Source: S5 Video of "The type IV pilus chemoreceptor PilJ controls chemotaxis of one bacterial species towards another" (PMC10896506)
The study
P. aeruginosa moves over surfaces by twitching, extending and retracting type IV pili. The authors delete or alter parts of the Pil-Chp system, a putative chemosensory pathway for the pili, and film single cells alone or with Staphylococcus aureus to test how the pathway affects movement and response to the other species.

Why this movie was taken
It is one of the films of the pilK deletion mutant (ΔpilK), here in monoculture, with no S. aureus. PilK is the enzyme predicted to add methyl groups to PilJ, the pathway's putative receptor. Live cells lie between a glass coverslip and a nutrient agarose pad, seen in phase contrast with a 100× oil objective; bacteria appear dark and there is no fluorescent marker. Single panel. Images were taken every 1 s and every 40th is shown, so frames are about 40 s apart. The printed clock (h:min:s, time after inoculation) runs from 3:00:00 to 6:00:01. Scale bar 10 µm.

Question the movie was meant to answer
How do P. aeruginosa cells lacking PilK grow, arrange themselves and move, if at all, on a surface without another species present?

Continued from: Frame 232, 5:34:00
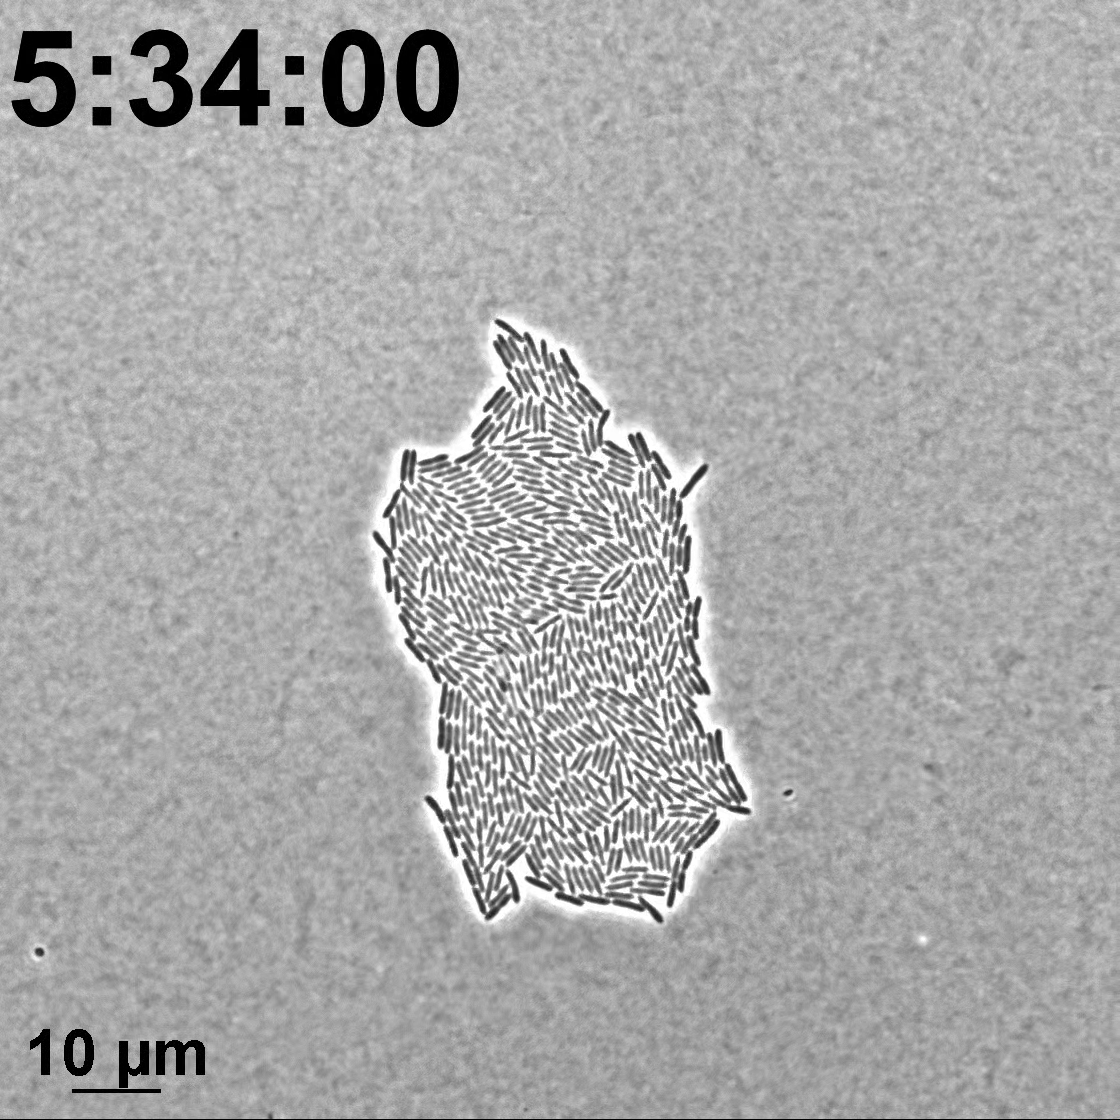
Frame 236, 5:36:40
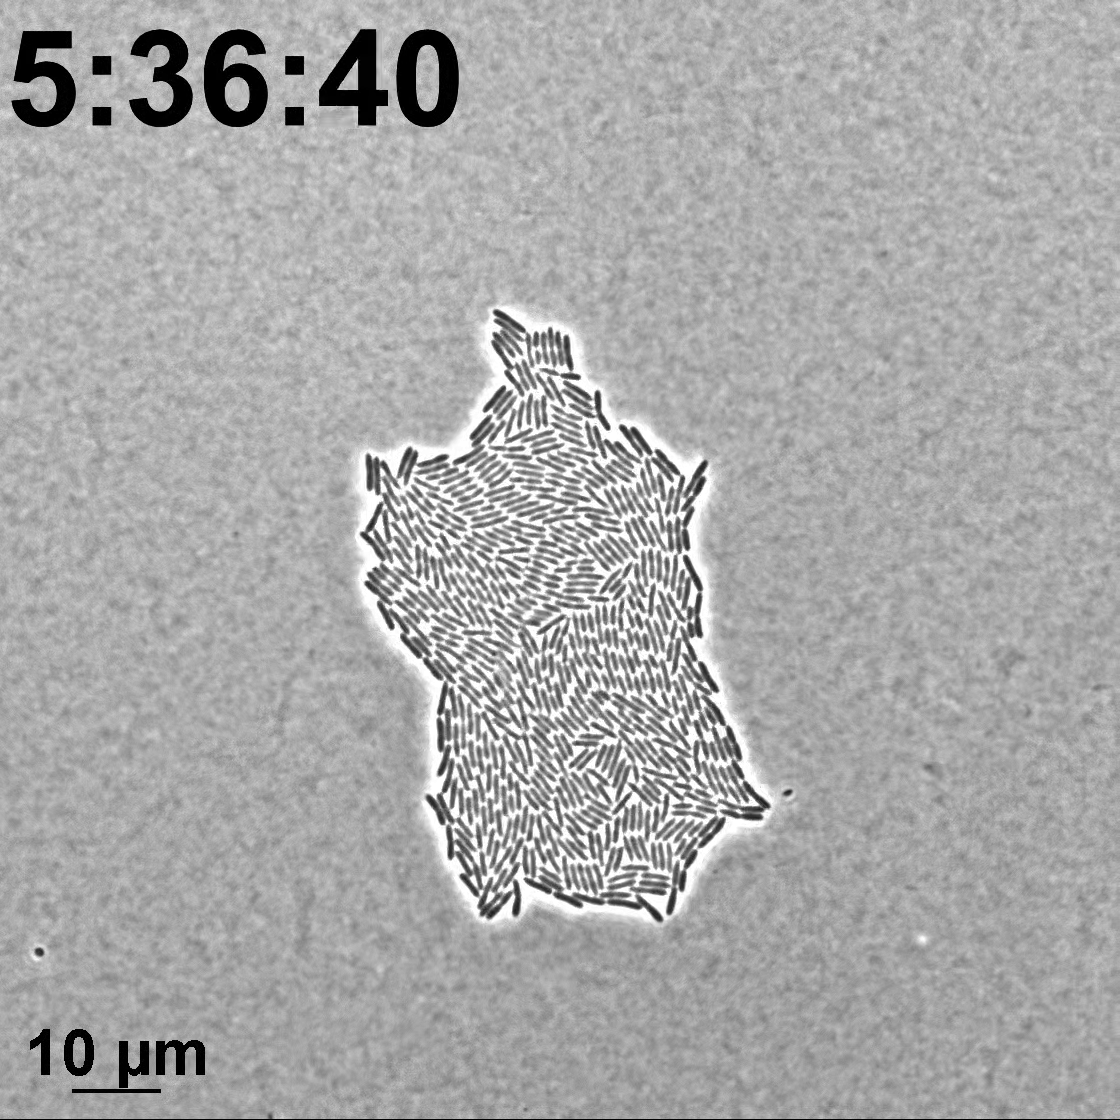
The ΔpilK raft takes its nearly free rod back: by 5:35:20 a neighbour has slid up beside it on the upper flank, leaving the two as a side-by-side pair. The rod itself barely moves, so the raft probably reached it through growth and local slipping, with adhesion or capillarity possibly holding the pair together. Its long stay outside the edge was not the start of twitching.

The opposite upper flank slips most. Mainly between 5:34:40 and 5:35:20, its obliquely aligned rods bulge outward by about 2 µm, probably releasing growth pressure. Then, between 5:36:00 and 5:36:40, a small parallel bundle emerges about 3 µm beyond the upper shoulder. Compressed cells behind could eject it, though pilus retraction also fits.

The lower lobe's corner resumes moving, gaining about 2 µm fairly steadily as its indented flank straightens, consistent with pushing from growth. At the upper end, rods part into two differently oriented bundles. Still no cell travels away.

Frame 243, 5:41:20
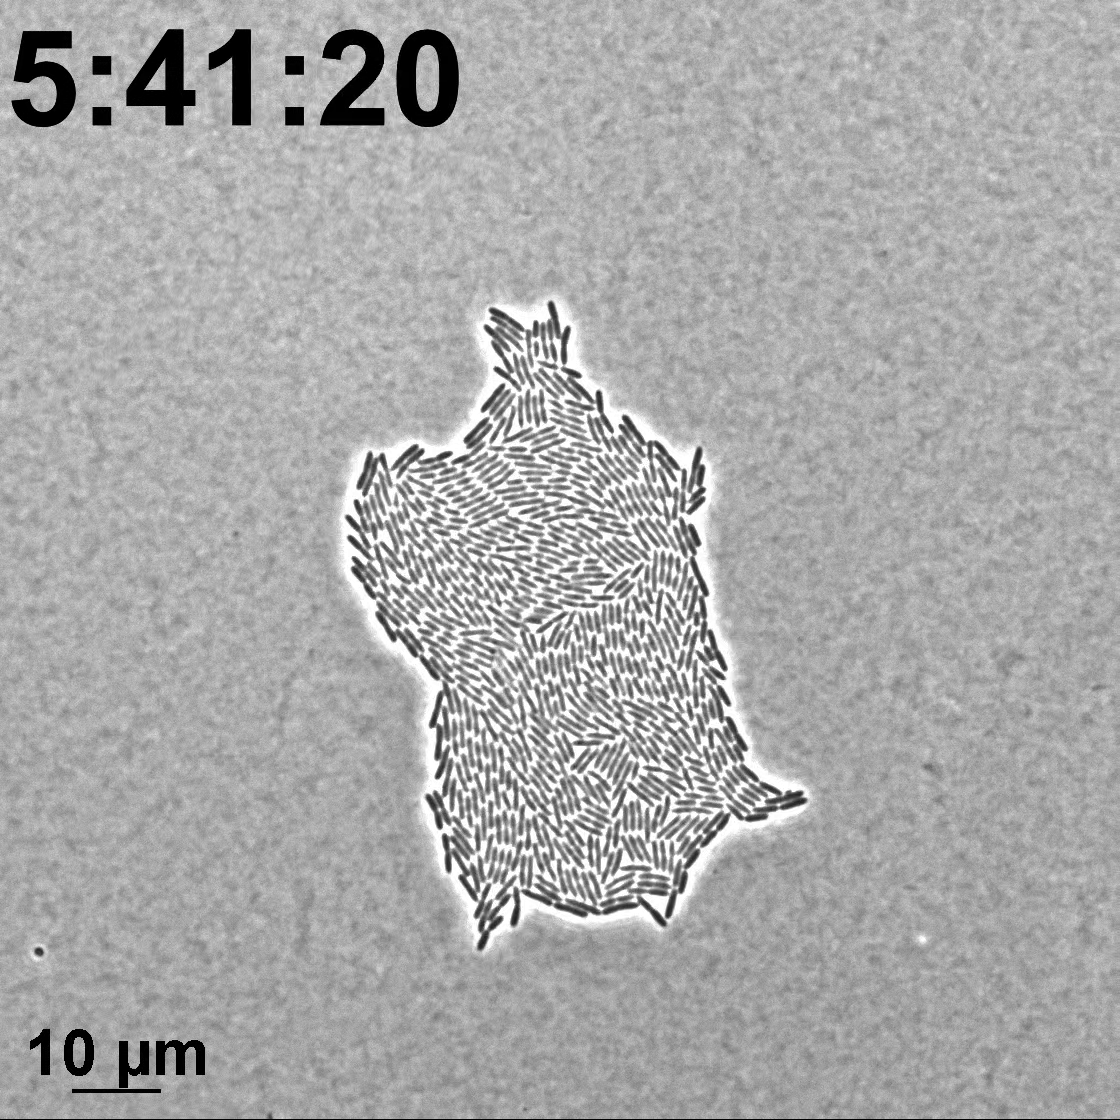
The ΔpilK raft again expands in separate slips, with growth probably loading stress that different edges release at different moments. The lower lobe's corner, which had crept forward, advances about 4 µm, mostly between 5:38:00 and 5:40:01, then nearly stops. Its leading rods are now drawn into a slender spur whose neighbours trail in line. Pushing along their shared axis could extrude them, though pilus pulls by the leaders fit this stretched-out file too.

Single rods also slide lengthwise. One at the upper end moves roughly 3 µm outward between 5:38:00 and 5:38:40, then holds its place; another at the lower tip gains a similar distance in the final 40 seconds. Elongation of these cells cannot explain that speed, so squeezing or brief pilus retraction must be added.

After 5:40:01, the flank below the bundle at the upper shoulder bulges about 2 µm as rods swing outward and align obliquely, filling its indentations and absorbing that bundle. Such coordinated turning favours growth pressure. No cell travels away.

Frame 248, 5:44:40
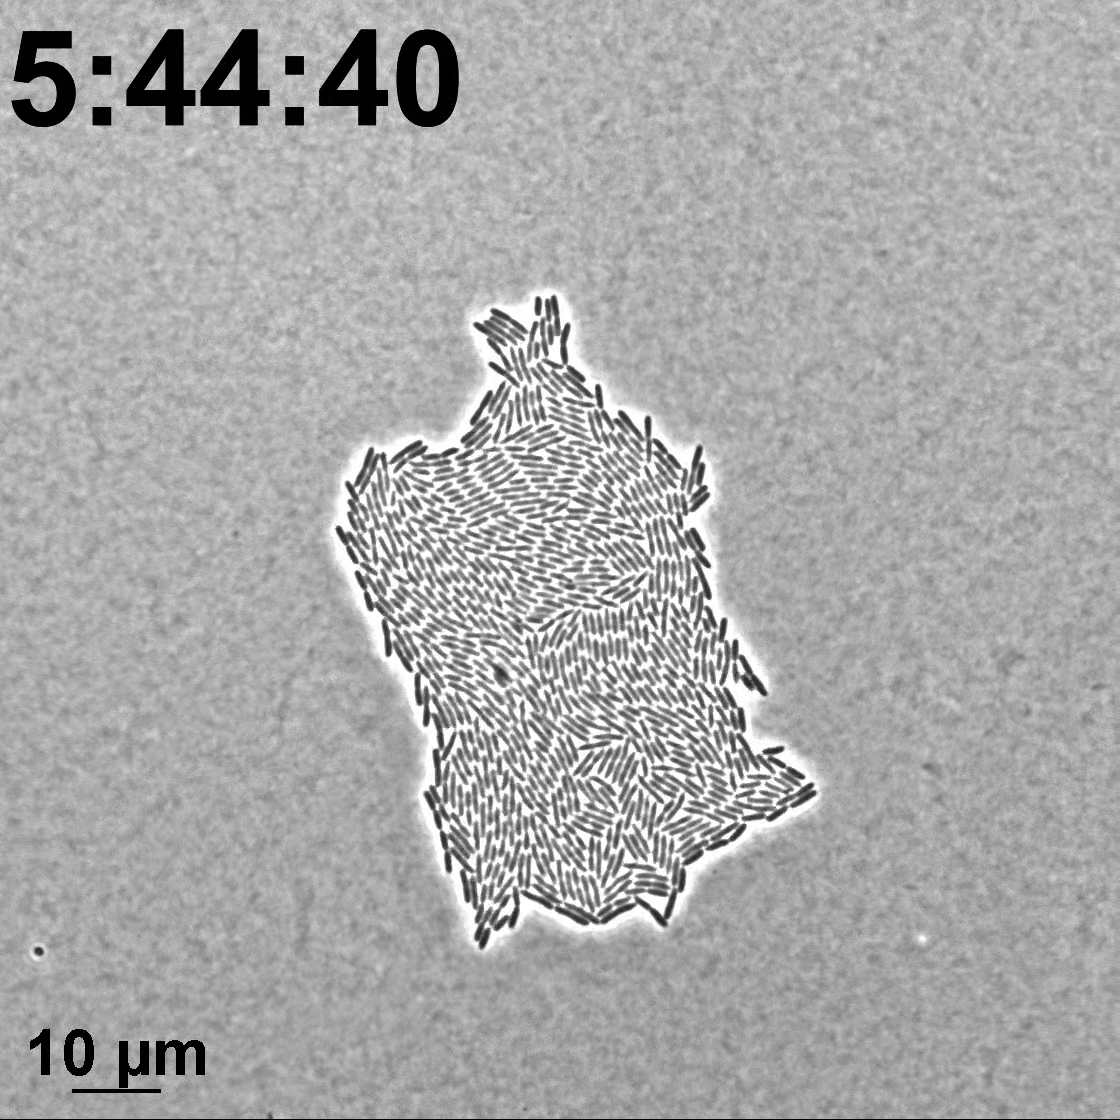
The ΔpilK raft now shows its strongest sign so far of growth pressure escaping out of the plane. Deep in the crowd beside the waist, where differently oriented patches meet, a compact dark spot appears faintly by 5:42:40, is distinct by 5:43:20 and persists. It lies within about 2 µm of the smaller dot seen there ten minutes earlier. It is probably a cell tipped upright or squeezed over its neighbours, since a longer optical path would darken it in phase contrast; a dying cell is possible. In confined *E. coli* colonies, compressed rods leave the plane to start a second layer, helped by small irregularities in the surface, and no pili are needed (PMC4208374). A local irregularity here could explain the repeat.

Sideways release continues. Between 5:42:00 and 5:42:40, rods pour into the slender spur, turning it into a broad wedge while its tip gains only about 1 µm. That massed filling favours pushing from behind. The waist's indentation fills mostly by 5:43:20, straightening that flank. On the opposite flank, a few rods slip out from 5:42:40, and their leading cell slides farther along the edge in the last 40 seconds; squeezing or pilus pulls could drive it. No cell disperses.

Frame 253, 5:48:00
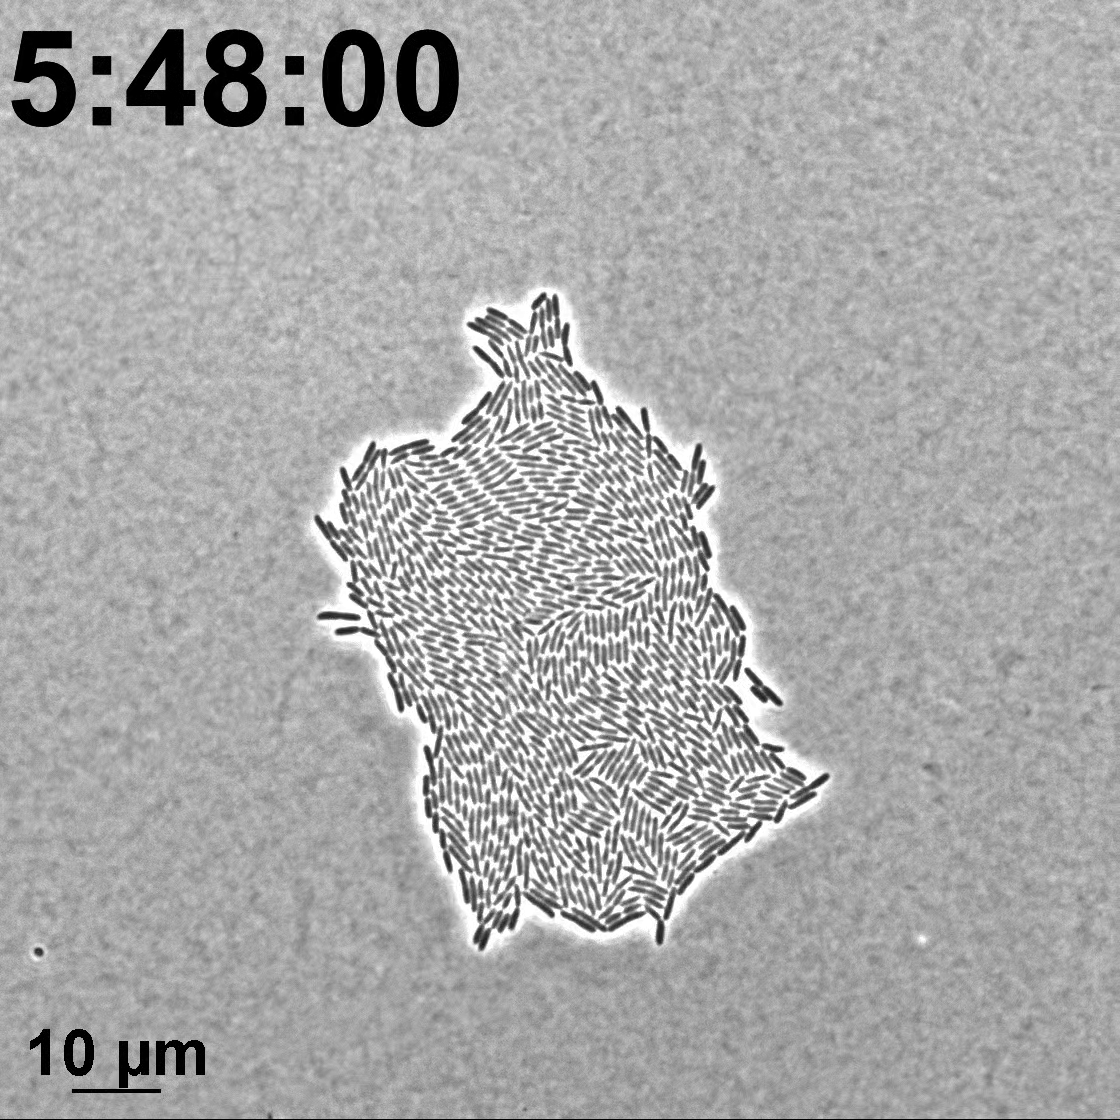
The ΔpilK raft reverses its apparent escape out of the plane: the dark spot near the waist is still present at 5:45:20 but gone by 5:46:00, with ordinary rods in its place. I suggested it might start a second layer, but a cell tipped briefly upright that then lay back down fits better; a persistent dead cell is now unlikely.

Stress then appears to be released sideways. On the nearest flank, rods tilt out by 5:46:40 and stand almost perpendicular to the edge by 5:47:20, the longest reaching about 5 µm beyond it and barely touching the raft, then hold still. Sudden ejection by crowded neighbours fits this stop-start motion, though brief pilus pulls remain possible.

On the opposite flank, the leading rods slide roughly 2 µm farther by 5:45:20 and stall, touching the raft by their inner poles at most. Behind them, edge rods bulge outward after 5:46:40, probably pushed by growth. None has twitched away.

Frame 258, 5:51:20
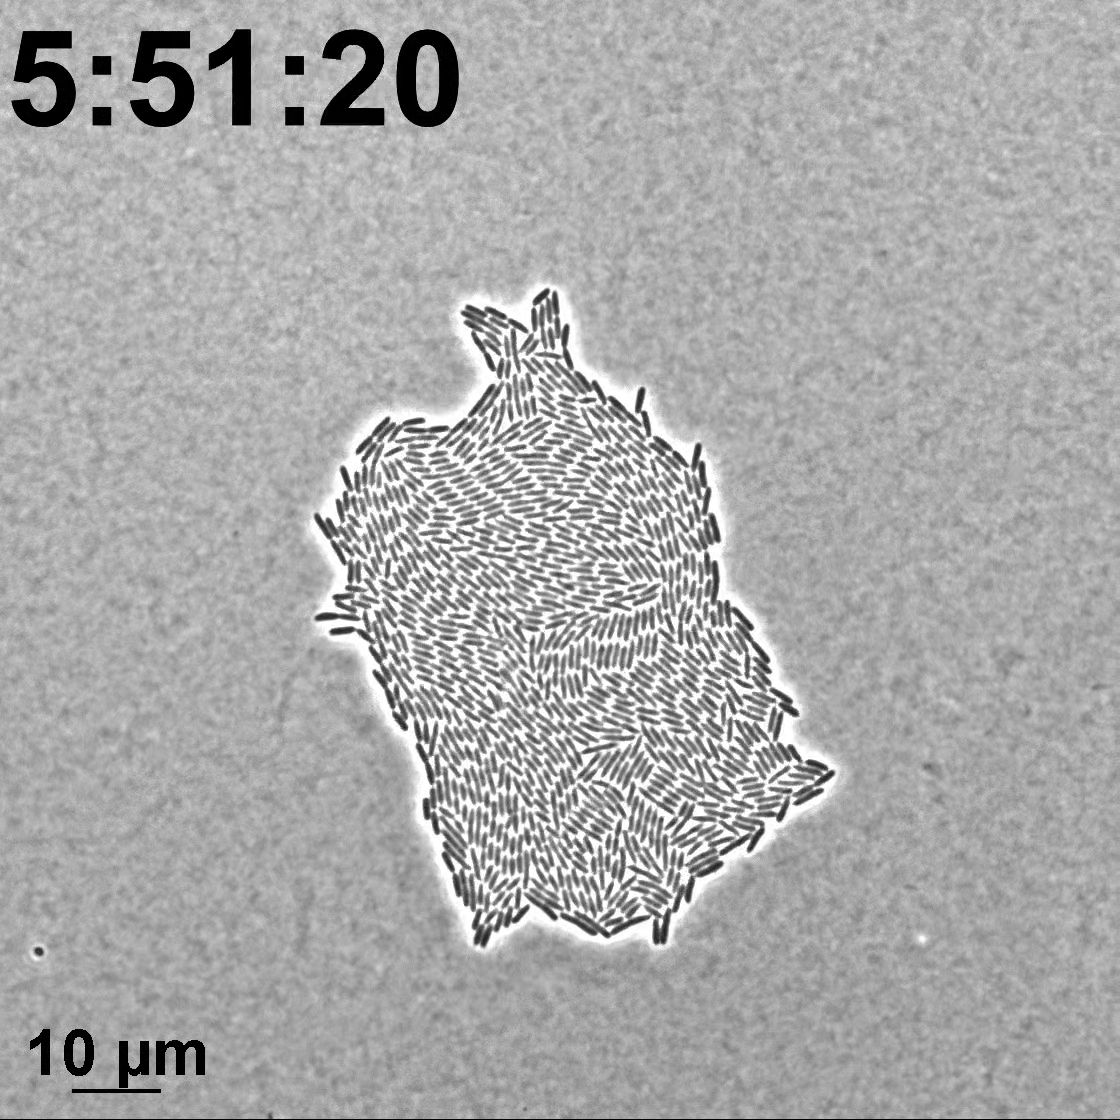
The ΔpilK raft keeps turning growth into sideways filling, and its latest strays are reabsorbed rather than dispersing. Its length stays near 74 µm. On the flank above the lower lobe's corner, cells surge into the indentation between 5:48:00 and 5:48:40, reaching the barely attached leading rods as many edge rods turn crosswise. The edge then advances more slowly and is much straighter by 5:51:20. One abrupt slip involving many neighbours suits released growth stress better than independent pilus pulls, although these could help draw the strays in.

Inside, a weaker dark spot returns at 5:49:20 in almost the same place as the last one and has nearly faded by 5:50:00. Cells probably tip there repeatedly without founding a second layer; a flaw in the pad or glass, or an object beneath the cells, could single out that place.

The nearly perpendicular rods on the opposite flank hardly move, while neighbours emerge beside them by 5:50:00, so their earlier ejection did not begin twitching. After 5:50:00, rods at the upper shoulder on that side bulge outward. On the upper part of the other flank, a rod slides roughly 2 µm outward; squeezing or a brief pilus pull could drive it. No cell travels away.

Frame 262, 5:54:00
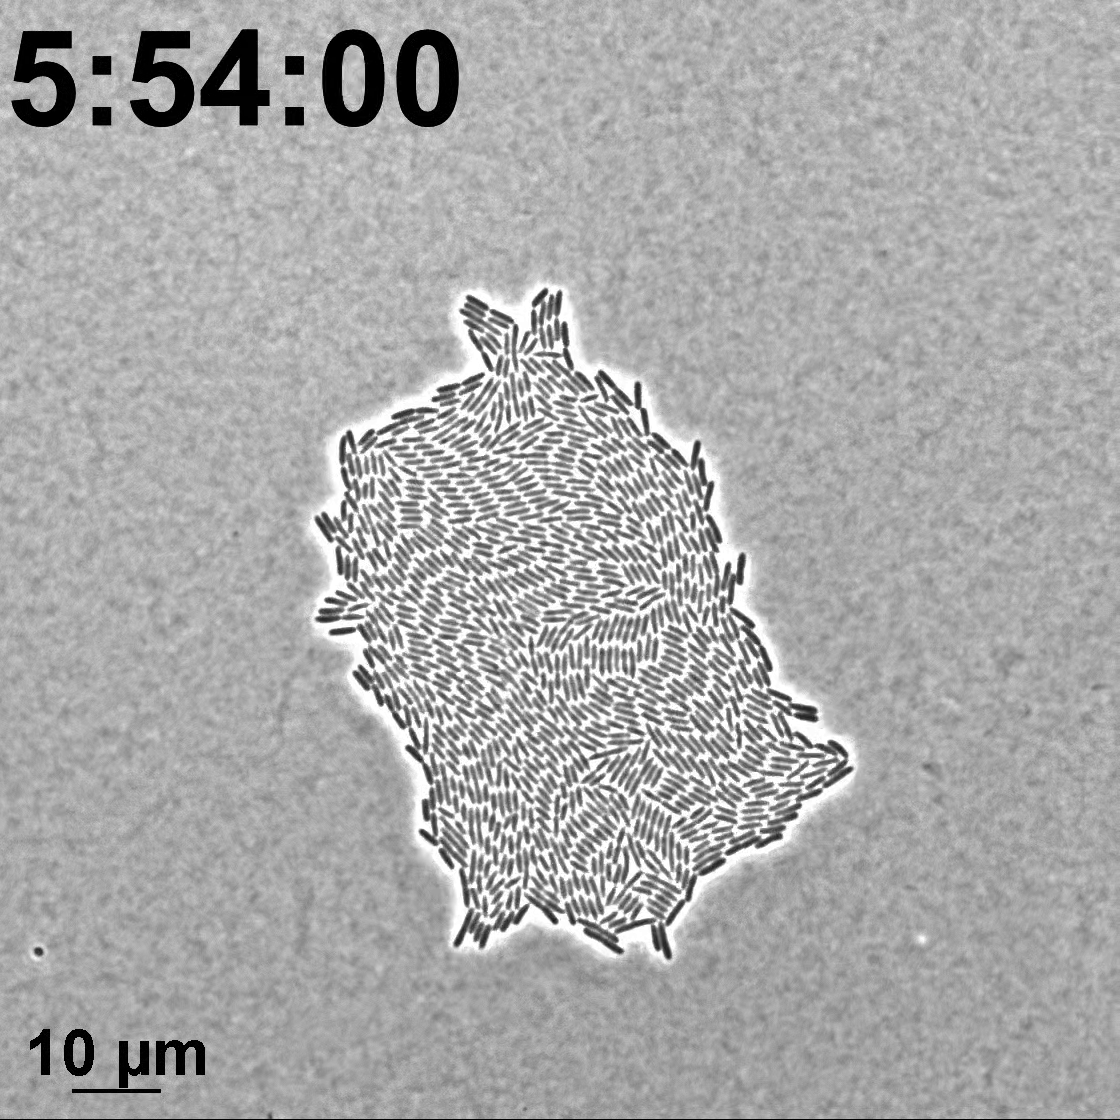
The ΔpilK raft continues to turn growth into sideways filling, this time mainly in the recess between one upper shoulder and the narrow upper end. The edge there advances as much as about 4 µm: rods first swing parallel to it by 5:52:00, making a smooth arc, and then form a nearly straight slope by 5:53:20. The old rounded shoulder becomes a square corner where upright rods meet this slope. Such coordinated turning suits crowded, elongating cells pushing into the least-resisted space, while the upper end's two bundles barely move.

The lower lobe's corner gains about 2 µm by 5:53:20, then stalls as neighbours slide alongside its leading rods and blunt it. Above it, a small bundle slides roughly 2 µm outward. On the same side, an edge rod slips out near the waist by 5:53:20 and farther by 5:54:00; squeezing or brief pilus pulls fit both. The near-perpendicular rods opposite hold still, gaining a neighbour between them. No cell travels away.

